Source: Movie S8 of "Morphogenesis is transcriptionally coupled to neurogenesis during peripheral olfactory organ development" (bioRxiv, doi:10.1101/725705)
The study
The authors film early olfactory neurons and their progenitors (EON) in living zebrafish embryos, and test what the transcription factor Neurog1, the chemokine receptor Cxcr4b and its ligand Cxcl12a do in shaping the olfactory cup.

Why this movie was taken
It is the control for an experiment adding a Cxcr4b transgene to neurog1 mutants. If S8, the embryo is a control (not neurog1 mutant) carrying Tg(-8.4neurog1:cxcr4b-mCherry), which drives Cxcr4b from a neurog1 regulatory fragment; S7 is the mutant with this transgene. Green is Tg(-8.4neurog1:gfp), marking neurog1-expressing cells, including EON. Three successive parts: the acquisition, tracking of one EON from the anterior group (labelled "Anterior EON track"), and a still of its track. The ball marks the tracked cell; the line is its path, light blue (cyan in S7) for the early phase (12-18 hpf), grey later. Confocal stacks every 7 min, 12 to 27 hpf; printed clock starts at 0. Scale bar 40 µm.

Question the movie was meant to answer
How does an anterior EON move during olfactory cup formation when the embryo carries the Cxcr4b transgene?

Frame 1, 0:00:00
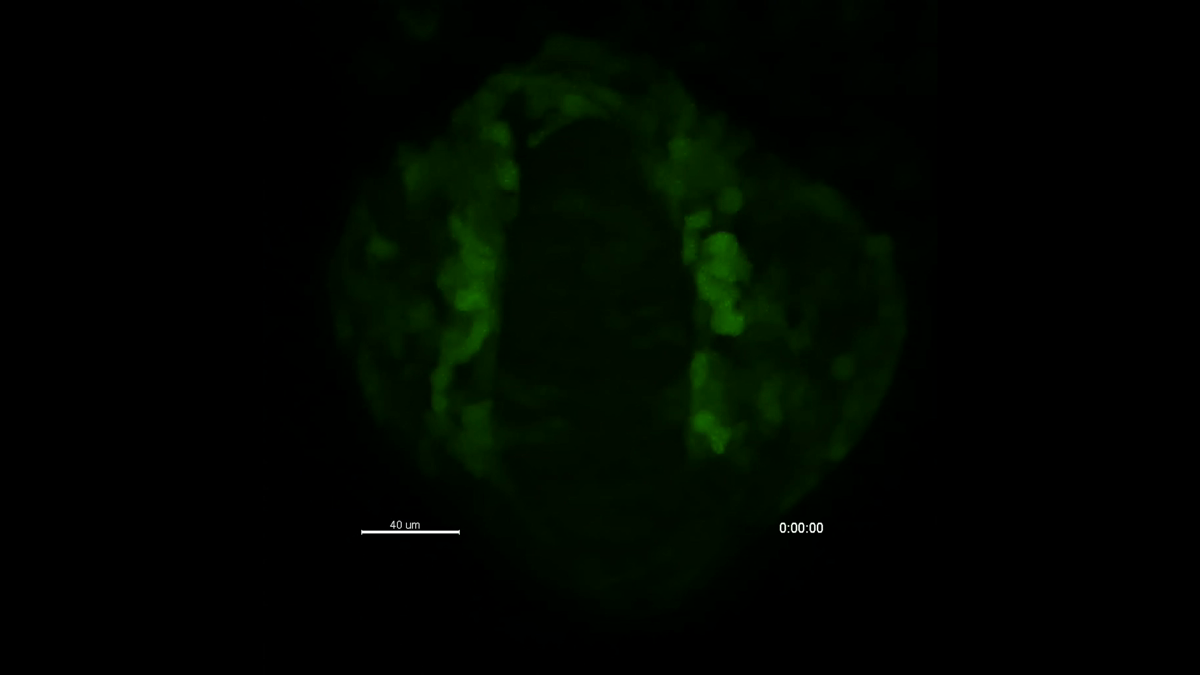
The olfactory cup is built from paired fields of early olfactory neurons and their progenitors (EON), which begin as elongated bands flanking the anterior neural tissue and gather into compact organs during these hours. Neurog1 is a proneural transcription factor. The study asks whether it also steers morphogenesis through Cxcr4b, a G-protein-coupled receptor that in other migrating cells, such as zebrafish germ cells and the lateral line primordium, turns Cxcl12a cues into directed movement. The transgene supplies Cxcr4b under a neurog1 regulatory fragment, independently of the endogenous cxcr4b locus. In this probable non-mutant control, the question is whether an anterior EON still travels normally with the added receptor, a baseline for judging any rescue in neurog1 mutants.

At about 12 hpf, the organ is still unassembled. GFP-positive cells lie in two long, uneven bands beside the largely unlabelled midline tissue, probably the forebrain primordium, with brighter clusters separated by gaps and weaker cells scattered laterally. Each band spans about 100 µm or more, so cells at its ends have far to converge. The varied GFP levels probably reflect staggered neurog1 activation, although GFP persistence and cell depth also contribute. GFP does not report Cxcr4b level or signalling, and one frame cannot show movement.

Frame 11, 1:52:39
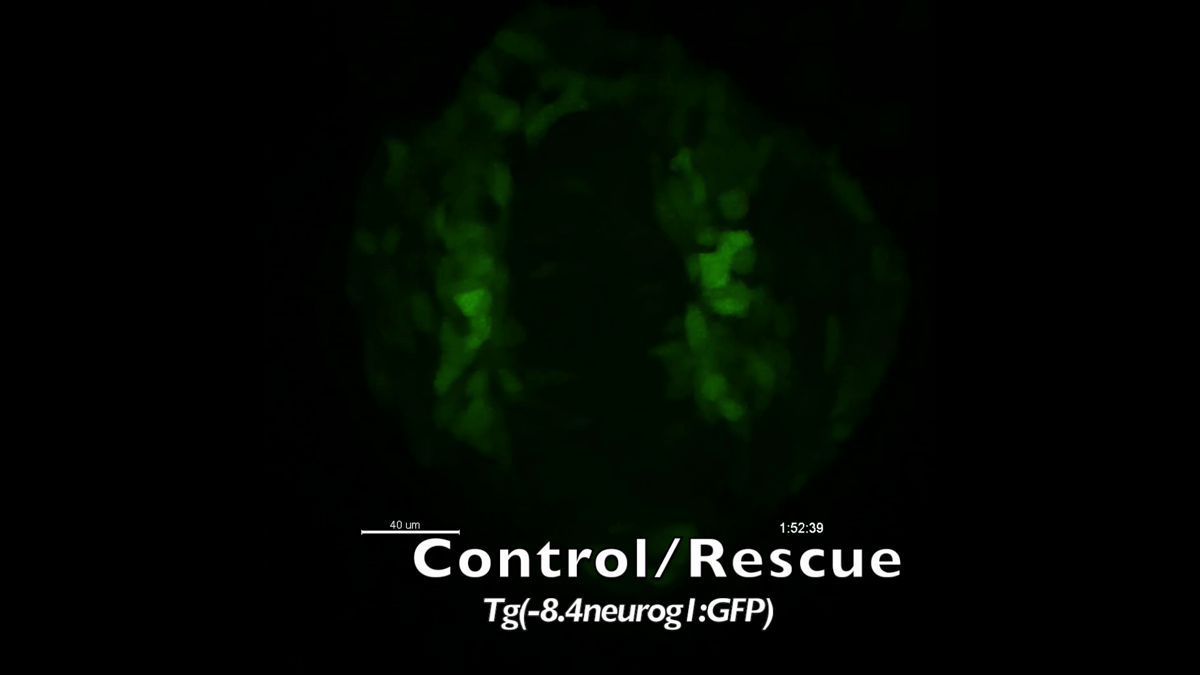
The EON fields are beginning to condense along their length, with no cup yet. In one band, the cluster farthest from the arc of GFP-positive cells bridging the midline moves about 13 µm toward the bright central cluster, nearly closing the gap between them. The central cluster moves only about 4 µm the same way, so the approach of roughly 9 µm is more than drift of the whole embryo. Active migration is possible, but the brain beside the opposite band carries its own faint GFP-positive cells about 16 µm in the same direction, so moving neural tissue could take these EON with it. In other embryos, neurog1:GFP-positive forebrain cells also move anteriorly while the olfactory cells gather [PMC11666240]. The central cluster also loosens into distinct cells, suggesting that neighbours rearrange; the opposite band shortens less clearly.

The medial tapered cells were already faintly visible beside one band at the start and become recognisable beside both after about an hour. They are probably neural cells beginning to express the reporter.

The "Control/Rescue" label supports the transgenic control. No cell is tracked yet, and Cxcr4b's contribution cannot be separated here.

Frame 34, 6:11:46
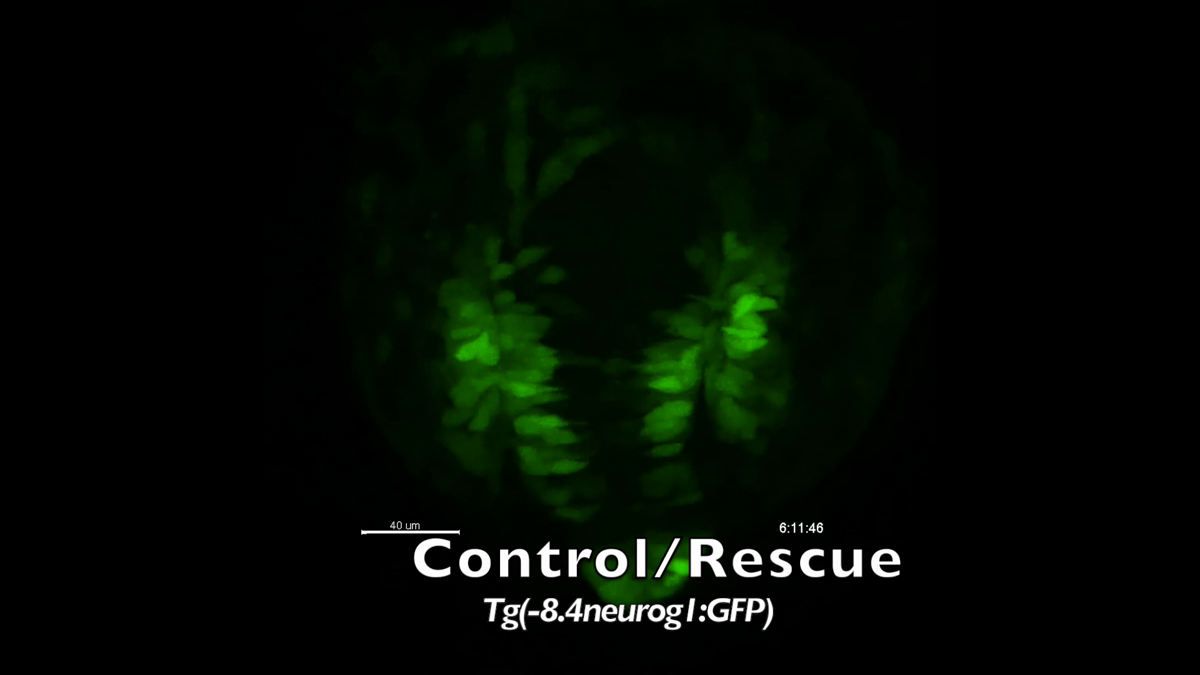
The two EON fields have compacted markedly along their length, with most of the shortening at the end nearest the GFP-positive arc, probably anterior. That end shifts about 30 µm, the brightest cells about 20 µm and the opposite end much less, bringing each field to roughly 80–95 µm. This graded displacement indicates convergence on top of any whole-head drift, and now it is clear on both sides. Active migration probably contributes, but tissue deformation could too.

Bright EON change from blocky clumps into elongated cells stacked roughly mediolaterally, probably as they polarise and pack into an epithelium.

Medially, tapered cells multiply and brighten progressively, pointing toward the midline and separated from the EON by a thin dark boundary. This favours neural cells, probably telencephalic, switching on the neurog1 reporter, so the added medial signal is not EON growth. A separate midline group behind both fields also switches on the reporter from about 2 h and becomes one of the brightest structures; its position suggests diencephalic cells, possibly the epiphysis. A faint GFP-positive strand now spans the midline; its identity is unclear.

By about 18 hpf, convergence proceeds with the transgene presumably present, though no tracked cell yet tests individual behaviour.

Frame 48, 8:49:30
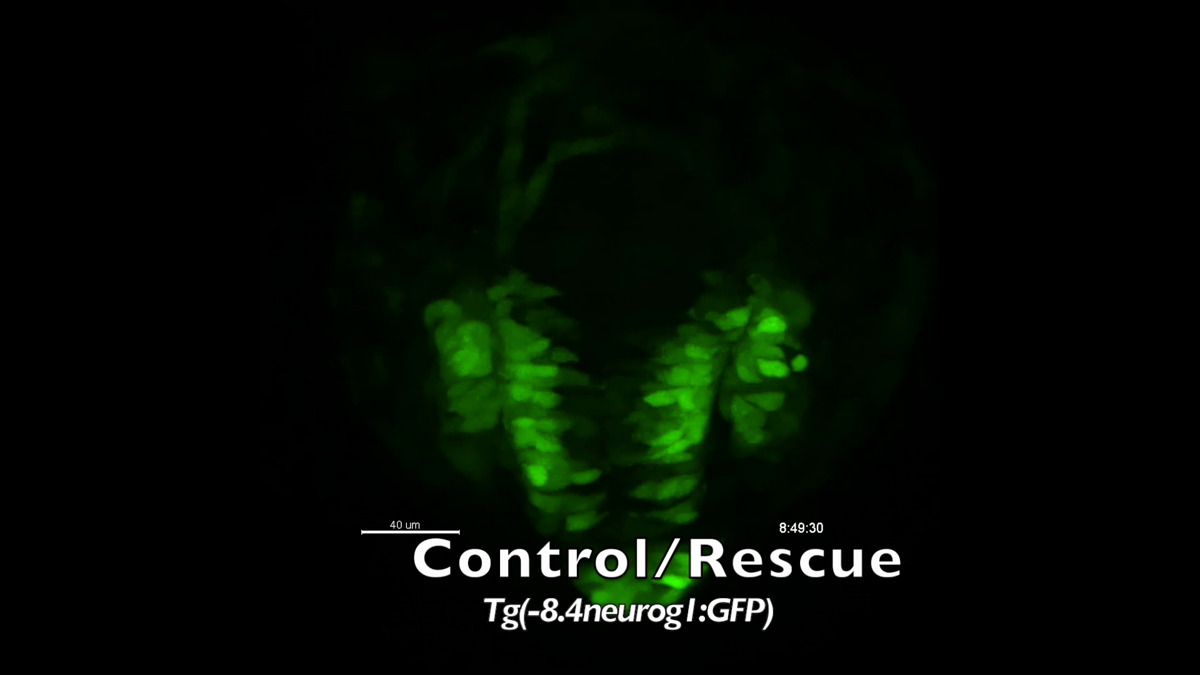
The EON are passing from long-range convergence into local packing. The end of each field nearest the probable anterior arc moves roughly 20 µm more, while the opposite end barely shifts, leaving compact masses of about 55–70 µm that look slightly broader laterally. Continued asymmetric shortening past about 18 hpf suggests gathering does not stop sharply when the study's early phase ends, though tissue deformation could contribute.

In one organ, EON become distinct wedges, several tapering toward the boundary with the brain; this is probably early epithelial, possibly rosette-like, organisation, not yet an evident cup. Between 7:19 and 7:30 the bright lateral end of one wedge separates as a small round cell, leaving a dimmer wedge behind. It could be a division product, an extruding fragment or an overlapping cell that slides free; no mitotic figure is resolved.

At the same organ's anteromedial edge, a thin curved GFP-positive cell stretches about 25 µm across the boundary zone toward the midline from about 6:30. By 8:49 its brightening body lies on the brain side, so it is probably a young forebrain neuron rather than an olfactory axon. The presumed telencephalic cells form denser, brighter ranks, consistent with ongoing neurogenesis. The midline strand has faded, so it was probably not a stable commissure.

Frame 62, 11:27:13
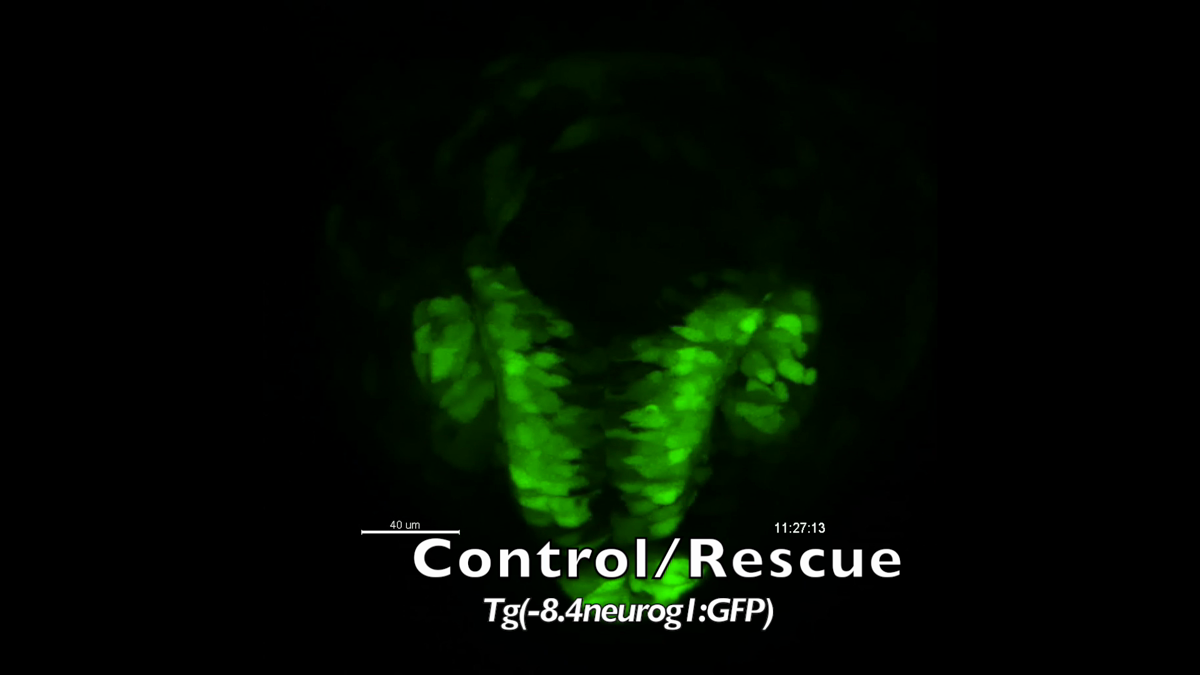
The EON are now mainly consolidating: at roughly 23.5 hpf, both organs have rounded, but neither loses much more than about 5–8 µm in length, far less than before. Convergence along the brain has therefore slowed, and lateral movement takes over: between about 8:40 and 10:40 both organs shift about 4–5 µm away from the midline. EON resolve into smaller, rounder profiles on one side and closely packed wedges on the other, fitting continued epithelial assembly, though no open cup is evident. The small round cell at the lateral edge persists and now abuts a bright EON, which weakens the extrusion or death reading without excluding it.

The presumed telencephalic cells fill gaps between ranks and brighten, consistent with continuing neurogenesis and GFP accumulation. Faint, rounded cells appear transiently near the midline; they may be progenitors rounding for division at the ventricular surface, but no division is resolved. Bright specks scatter there at about 9:12, gather into an irregular clump and become a small GFP-positive ring by 9:46. That sequence suggests a neural cell breaking up, with its debris perhaps taken up by another cell. A similar ring later lies among the neural cells on one side. The dark boundary separating EON from brain remains.

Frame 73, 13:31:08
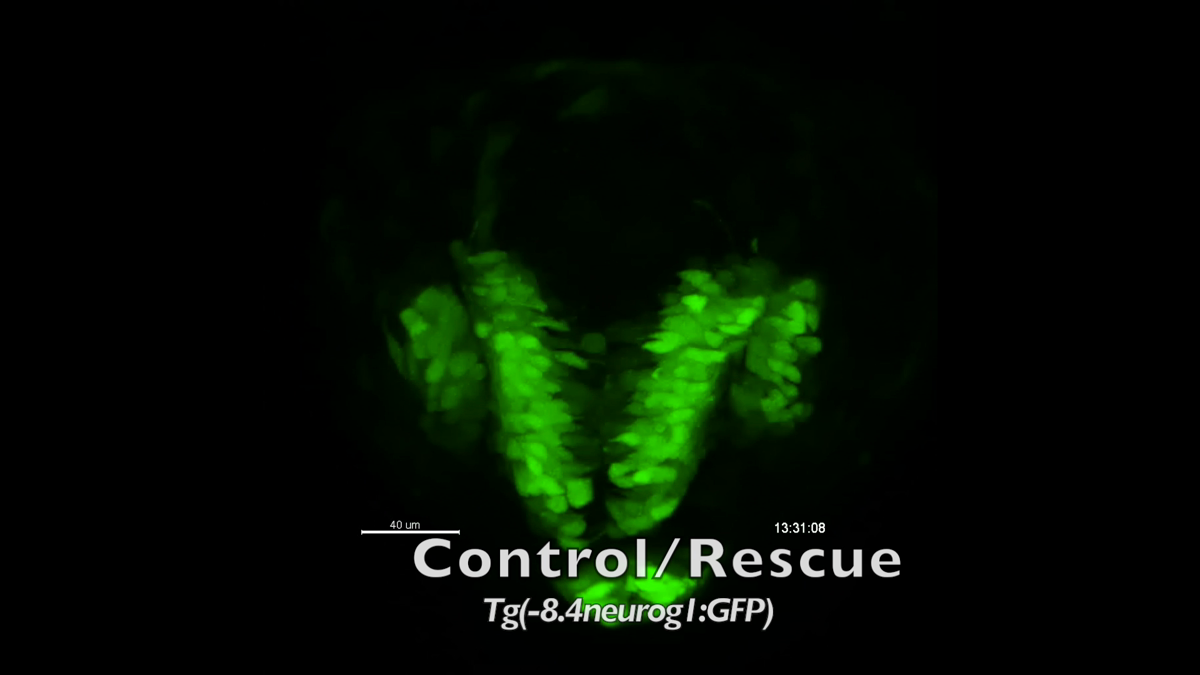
The EON have largely finished gathering and are now rearranging within compact organs. From about 23.5 to 25.5 hpf each organ keeps roughly the same length (about 50–60 µm). The organs shift about 4 µm anteriorly but the adjacent presumed telencephalon moves about 8 µm, so the brain slides forward past them. In one organ, small, rounded EON line the lateral margin. In the other, a dim patch already present at 11:27 stays enclosed by brighter EON; this may be the beginning of cup-like order, but no opening is resolved. A slender cell also extends anteriorly along that organ's lateral edge from about 12:57. The persistent round lateral cell remains at its edge, further disfavouring death or loss by extrusion.

Axon outgrowth is probably beginning. A small bright tip emerges near the anterior organ-brain boundary on one side by about 12:12; medial to it, a thin fibre starts at about 13:19 and by 13:31 arches some 20 µm further toward the midline.

In the presumed telencephalon, some spindle-shaped cells send fine processes toward the midline, consistent with neurons still attached apically. A faint round cell near the midline could be a progenitor preparing to divide. A GFP-positive ring, if the same object, moves about 18 µm laterally within 35 minutes, so this debris may be carried inside another cell.

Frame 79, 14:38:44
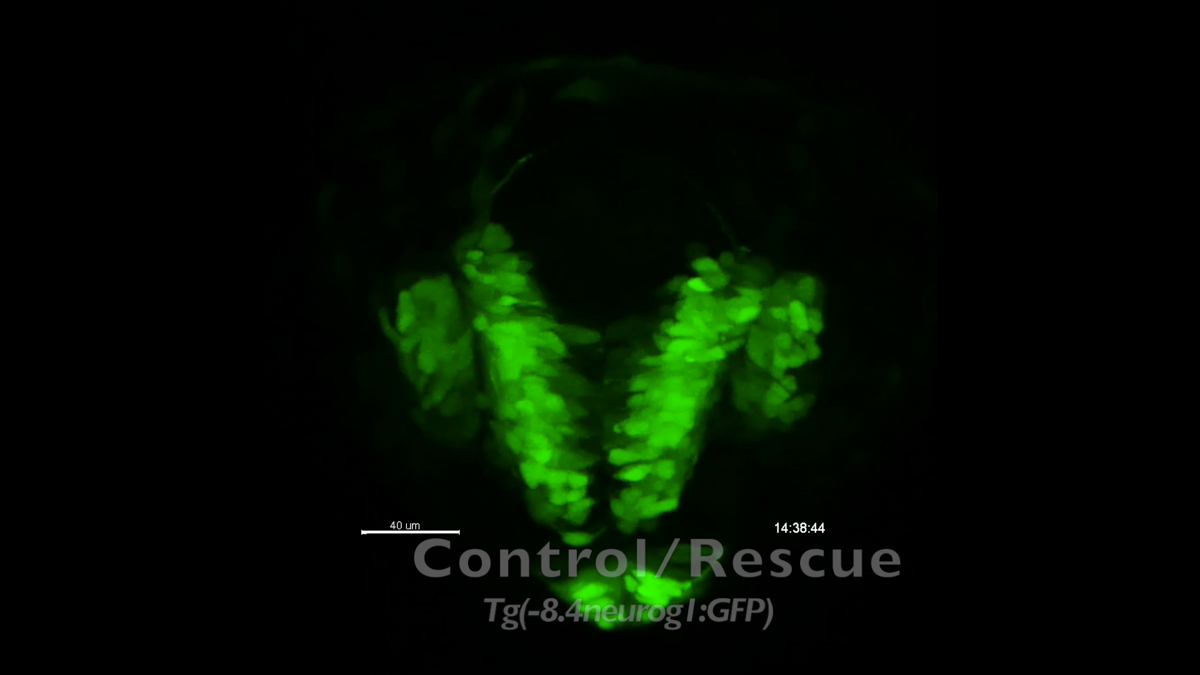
Gathering of the EON is essentially over by about 26.5 hpf. Each organ stays about 55–60 µm long and its cells only rearrange locally. In one organ, small rounded EON still crowd the lateral side, now separated by dark gaps; in the other, brighter lateral EON flank the persisting dim patch. No cup opening is resolved.

The active event is probably axon outgrowth. The fibre that began arching by 13:31 advances about 23 µm more by 14:05, roughly 40 µm/h, then pulls back about 7 µm and holds. This advance, retreat and pause is typical of a growth cone. Its counterpart on the other side appears as a speck at about 13:42 and as discontinuous segments at 13:53, then becomes a continuous strand without reaching further. Their bilateral symmetry and apparent origin beside the brain cells favour early commissural axons, known to form in the zebrafish forebrain around this age, but olfactory axons are not excluded.

The debris ring, if one object, shifts about 20 µm along the neural ranks, again suggesting transport within another cell.

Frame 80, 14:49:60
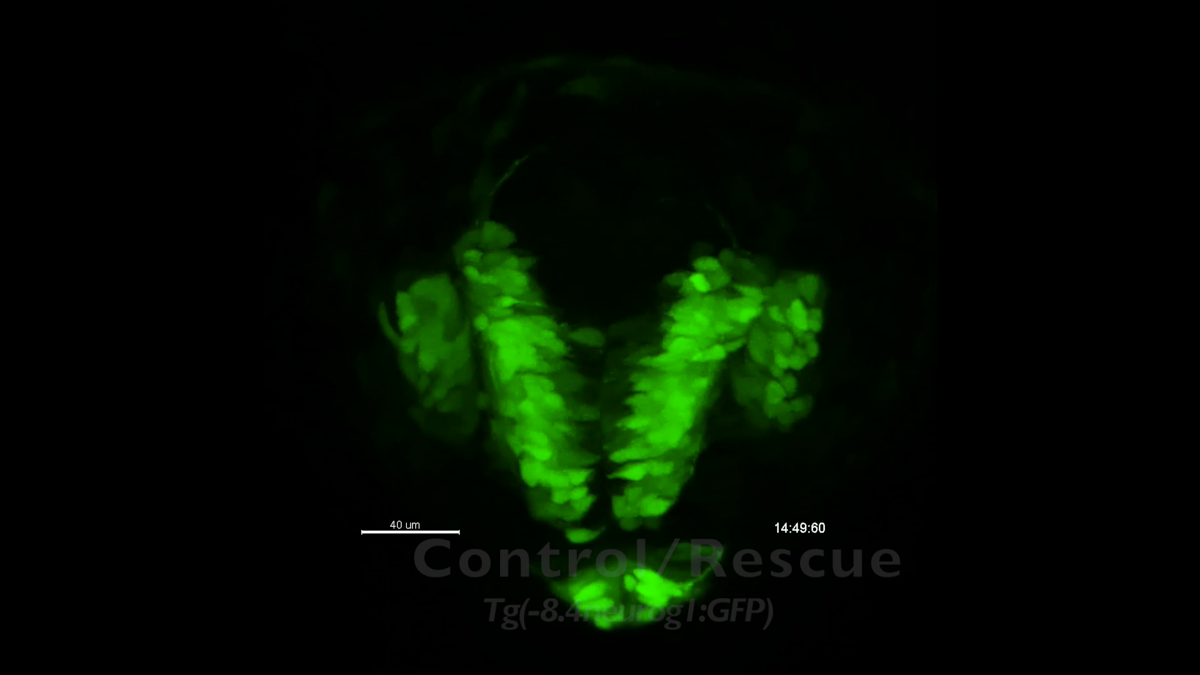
The system changes little over these 11 minutes, so the EON end the acquisition, near 27 hpf, in a stable, gathered state. Both organs keep their length and position, and their cells shift by only a few micrometres, which is within local rearrangement or focus change. In one organ, the dim patch medial to the bright lateral cells persists, still enclosed by brighter EON. Its persistence over more than three hours favours a real feature of the tissue, either weakly expressing cells or the start of a cup opening; this view cannot separate them.

The presumed commissural fibres persist on both sides. One looks more continuous at its tip, while the distal part of the other now lies about 20 µm farther posterior, so it has bent, withdrawn or been replaced by another process rather than simply advanced. They have not met and end about 50 µm apart. The presumed telencephalic neurons keep their tapered ends directed at the midline, as expected for cells still attached apically.

The debris ring is no longer recognisable where it was, so it may have been degraded, moved or left the imaged volume. Cxcr4b's effect on an individual anterior EON still awaits the track.

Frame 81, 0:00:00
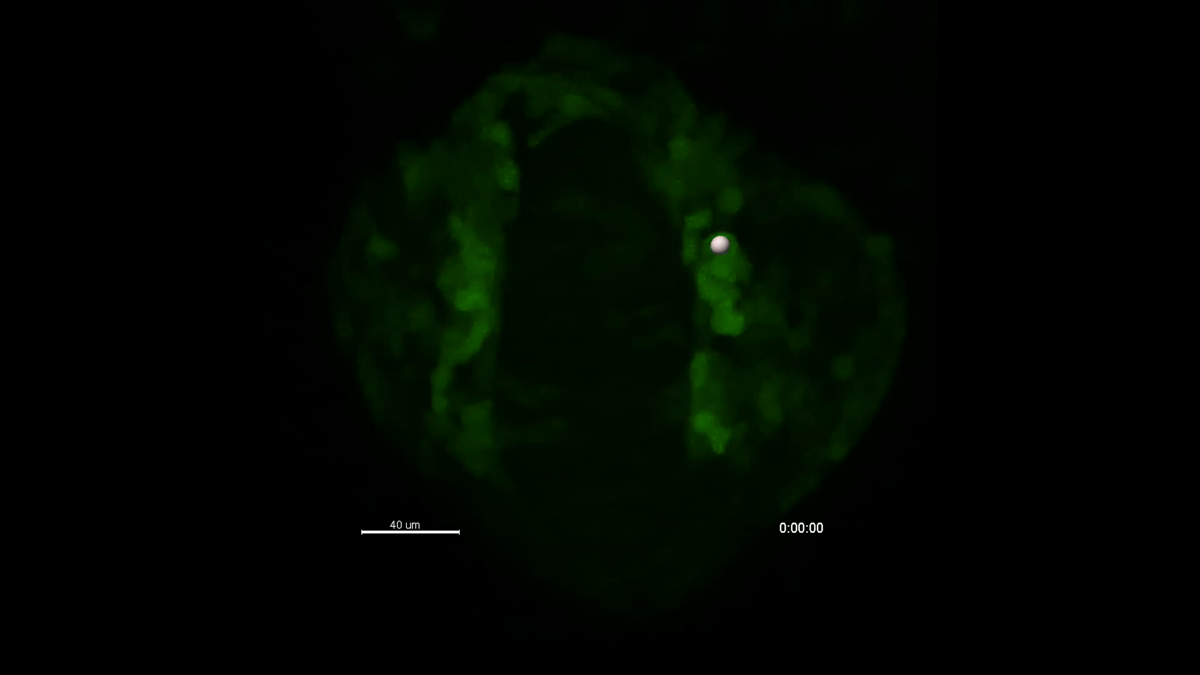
The movie returns to 12 hpf to follow a single EON, so the loss of the compact organs and brain signal is a replay, not a reversal of development. The marked cell sits at the arc-ward end of the bright central cluster in one band. Its choice as an anterior EON supports reading the arc side as anterior, although other GFP-positive cells lie still farther that way and their fate is unknown.

Against the final state, this cell begins about 10 µm anterior to where its organ's anterior edge will lie, and about 50 µm from that organ's centre. To join the organ, it should therefore move posteriorly and somewhat laterally. Active, possibly Cxcr4b-guided migration could provide the posterior component; growth of the brain medially, or head drift, could push the cell sideways without any crawling. No path has been drawn yet, so its direction, speed and persistence remain untested.

